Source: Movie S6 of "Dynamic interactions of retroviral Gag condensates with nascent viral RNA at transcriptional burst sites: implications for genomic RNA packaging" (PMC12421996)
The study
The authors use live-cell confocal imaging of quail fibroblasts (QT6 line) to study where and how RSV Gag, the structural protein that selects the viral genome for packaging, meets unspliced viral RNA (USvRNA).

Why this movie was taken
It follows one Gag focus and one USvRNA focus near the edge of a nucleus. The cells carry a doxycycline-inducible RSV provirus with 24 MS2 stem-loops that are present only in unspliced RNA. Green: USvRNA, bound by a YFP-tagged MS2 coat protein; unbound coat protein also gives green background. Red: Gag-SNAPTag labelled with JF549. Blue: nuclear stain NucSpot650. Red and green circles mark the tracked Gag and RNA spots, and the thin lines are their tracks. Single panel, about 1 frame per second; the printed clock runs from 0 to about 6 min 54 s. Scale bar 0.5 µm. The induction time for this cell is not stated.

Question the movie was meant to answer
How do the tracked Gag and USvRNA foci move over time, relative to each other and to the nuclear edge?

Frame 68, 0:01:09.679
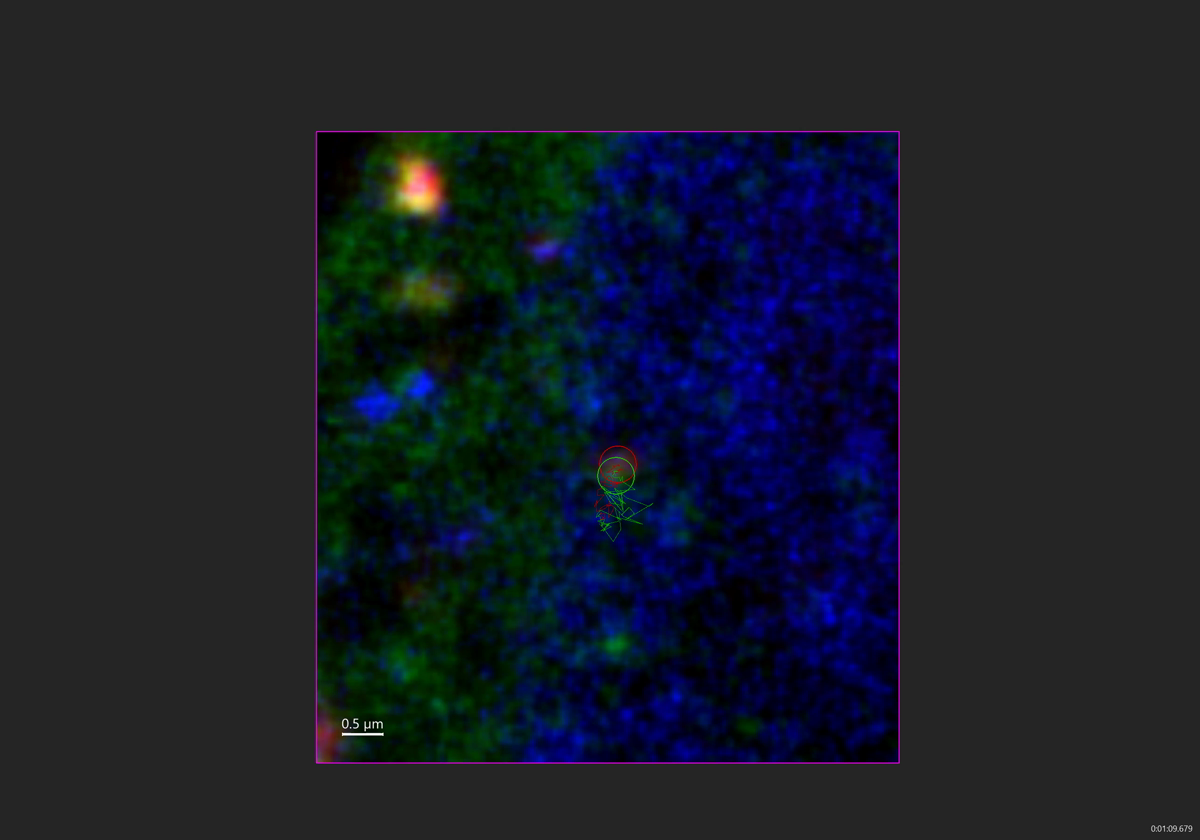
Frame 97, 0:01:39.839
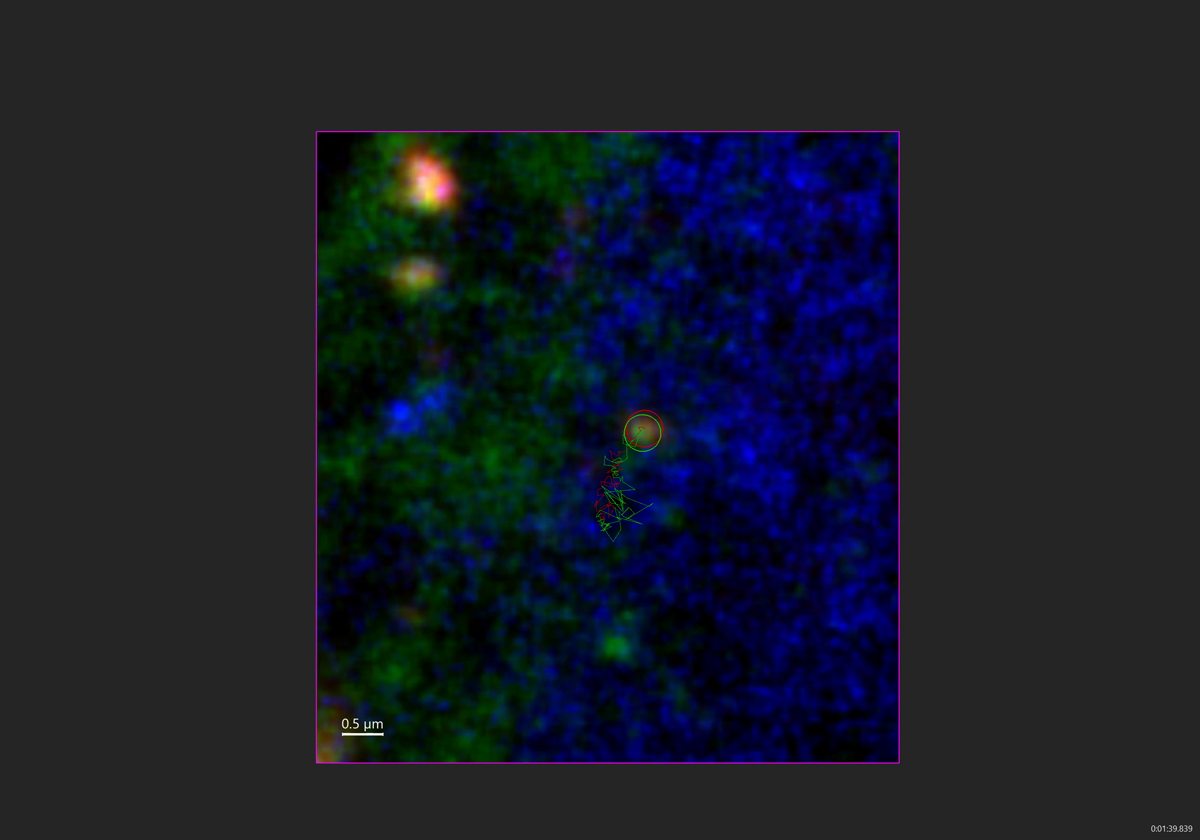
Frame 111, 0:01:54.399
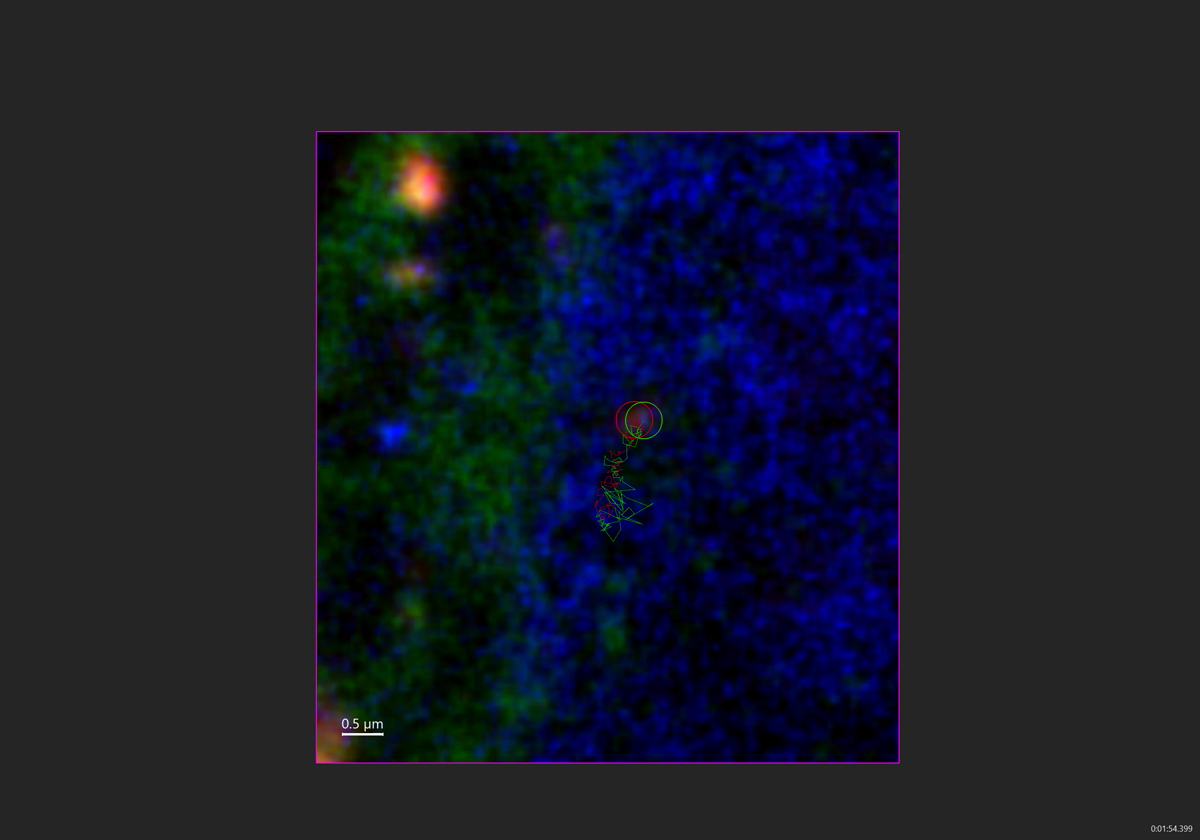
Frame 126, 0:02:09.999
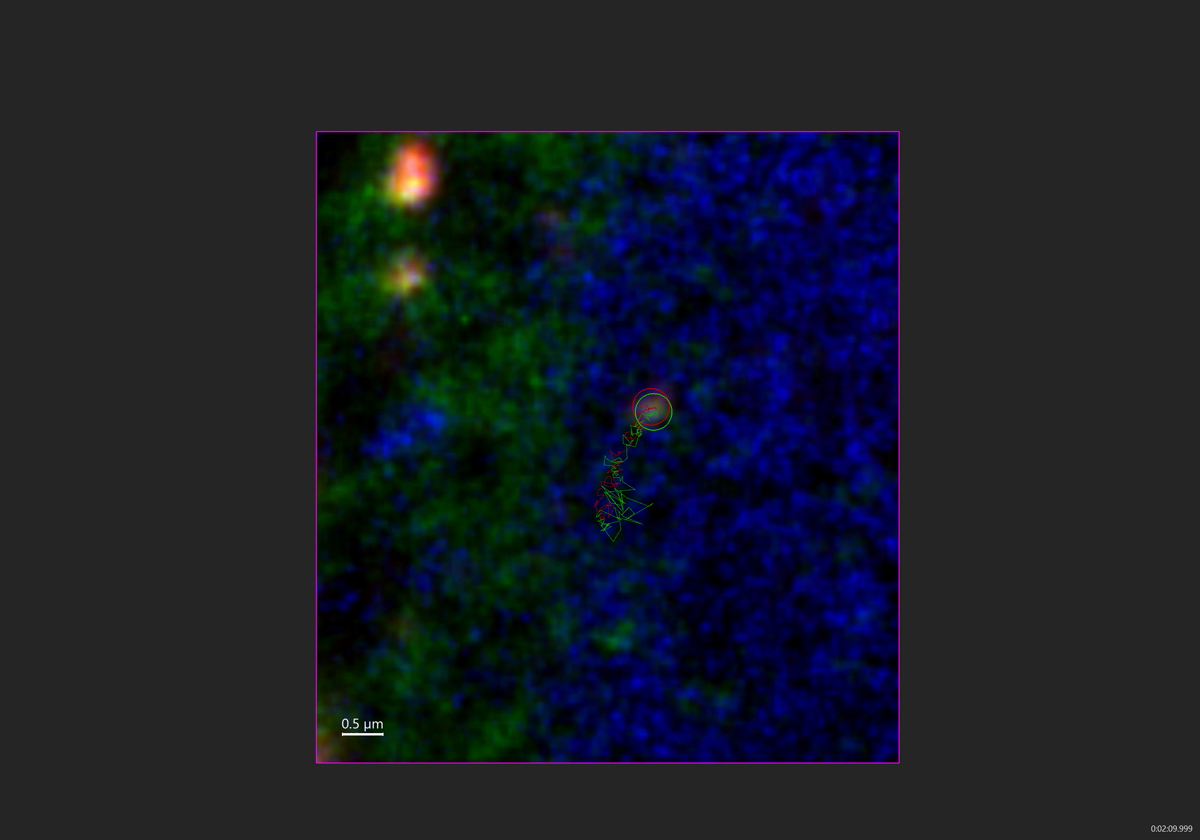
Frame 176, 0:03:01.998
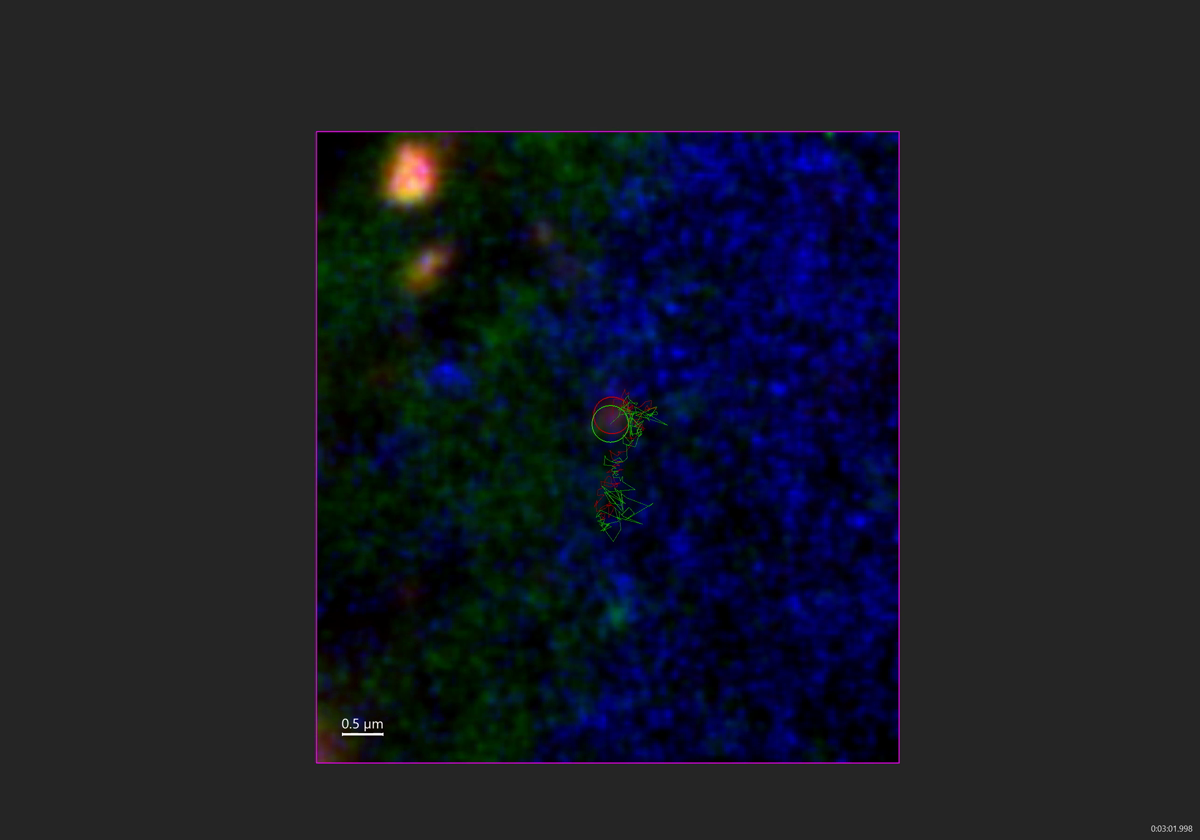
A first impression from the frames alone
Gag and USvRNA share a path over about half a micrometre, then make matched inward and outward swings. Seen: after about 60 s the two centres stay mostly within 0.1-0.2 µm. They move about 0.5 µm together by about 100 s while the neighbouring USvRNA focus stays put, and they swing in and out together near 3:14-3:25. Inference: two independent neighbours would rarely share these turns, so one Gag-RNA complex at the nuclear edge is favoured. Known from other work: RSV Gag enters the nucleus and could select its genome there. Co-movement does not prove direct binding, because both could ride on the same chromatin or envelope patch.

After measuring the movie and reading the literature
Viral Gag and RNA travel together near nucleus
In one cell, a spot of Rous sarcoma virus Gag protein and a spot of viral RNA moved as one for about two and a half minutes near the edge of the nucleus while a nearby RNA spot did not follow, which is the travelling complex the authors themselves describe.

First, what is missing. This is one Gag-RNA pair in one cell. Bead registration and an RNA-binding-deficient Gag, both needed to prove a direct complex, are not available, and the chromatin-motion test could be run only weakly.

A retrovirus must pick its own full-length RNA, and RSV Gag may do so in the nucleus. Here a Gag focus and an RNA focus near the nuclear margin appear to travel together. I asked whether that is real.

It is, in this pair. With both drawn tracks recovered, the centres lie a median 0.10 µm apart in frames 68-214, 96% within 0.2 µm. Between frames 68 and 97 both move about 0.54 µm; the neighbouring RNA focus has about 0.02 µm net movement. At 193-200 s both swing about 0.3 µm in x and return. The neighbour does not share the x swing, but it does share some y motion (r 0.51).

Eight-frame steps correlate at 0.79 and 0.90 against a shift null below 0.25. Non-overlapping steps and removal of slow drift leave the result standing, as does removal of the neighbour's motion. Green pixels without the RNA track give 0.80 and 0.85; displaced seeds give 0.16-0.50. A Gag-only spot shows no green excess, so colour bleed is unlikely.

Results against: coupling disappears in frames 215-260 and is weak until 330, then returns. The RNA spot is faintest and Gag moves least in 215-260, so this is probably lost localisation, but brief separation is not excluded. An apparent onset of coupling at 60 s is not supported, because the pixels are already coupled before it.

Three Gag-burst movies show little or no coupling. Their pairs are mostly farther apart, so they are contrasts, not matched controls or replicates.

The best reading is one mobile Gag-RNA particle, or a tethered pair (about 80%). A small shared chromatin or envelope patch remains possible. Direct binding, the driving force and export are untested.

The biology is not new. The authors say that the co-localised vRNP moved to and fro along the nuclear edge, and Fig 5 plots the distance. Their 2020 paper already reported Gag and RNA moving as a single complex near the nuclear periphery. Only the step measurement is added. The movie's RNA track stops near 242 s while Fig 5B continues to 595 s; they probably come from different tracking runs (inference).

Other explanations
1. Both ride a shared chromatin or envelope patch: about 12%. Against: neighbour 2.1-2.9 µm away has ~0 net motion while the pair moves 0.54 µm, and nuclear texture beside the pair shifts only 0.06-0.13 µm over frames 68-96. For / unresolved: the texture test erred by up to about 0.07 µm per axis on a known shift and once gave a 0.42 µm shift at low peak; the neighbour shares some y motion during the swing (r 0.51). A patch smaller than ~1.8 µm is not excluded.
2. Colour bleed of JF549 into YFP: about 3%. For: high-passed red and green intensities correlate (0.61), and blue is also raised at the spot. Against: the Gag-only spot at the field edge has no green excess (G/R -0.04 to -0.32), and the tracked spot's G/R falls 0.60 -> 0.28 -> 0.13. Display scaling limits this test.
3. Tracker or seed bias: about 4%. Displaced seeds give r up to 0.50 at lag 8 and 0.56 at lag 15, so bias is real but below the spot's value.
4. Stage or whole-cell drift: <1%.
5. Chance parallel motion: <1%.

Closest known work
PMC12421996 (source, opened): same movie, same conclusion; distance and intensity, no step correlation.
PMC7157774 (Maldonado 2020, opened passages): nearest independent result. Live QT6 cells, Gag-CFP and MS2-tagged RSV RNA "trafficked together ... as a single ribonucleoprotein (RNP) complex in the nucleoplasm near the nuclear periphery" and crossed the Sun1-marked envelope. Differs: transient transfection, 2 s frames, tracking of a co-localisation channel rather than two separate tracks.
PMC9537521 (not opened; start of abstract): cellular mRNPs at the pore, no Gag.
Left as new: only the measurement, i.e. step coupling in 1 pair with neighbour and shift controls. No new biology.

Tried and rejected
- A switch from uncoupled to coupled at ~60 s: contradicted by pixels.
- First neighbour measurement used a wrong position and gave no data; redone.
- Rim fits: blue minus green failed; blue only is usable to about frame 300, then unreliable, so no claim on rim crossing.
- Chromatic calibration on the upper-left bodies often left the spot; discarded.
- Blue-texture registration crashed, then ran with poor accuracy; weak evidence only.
- Frames 215-260: no coupling, in tracks or pixels. Reported as a result against, not explained away.

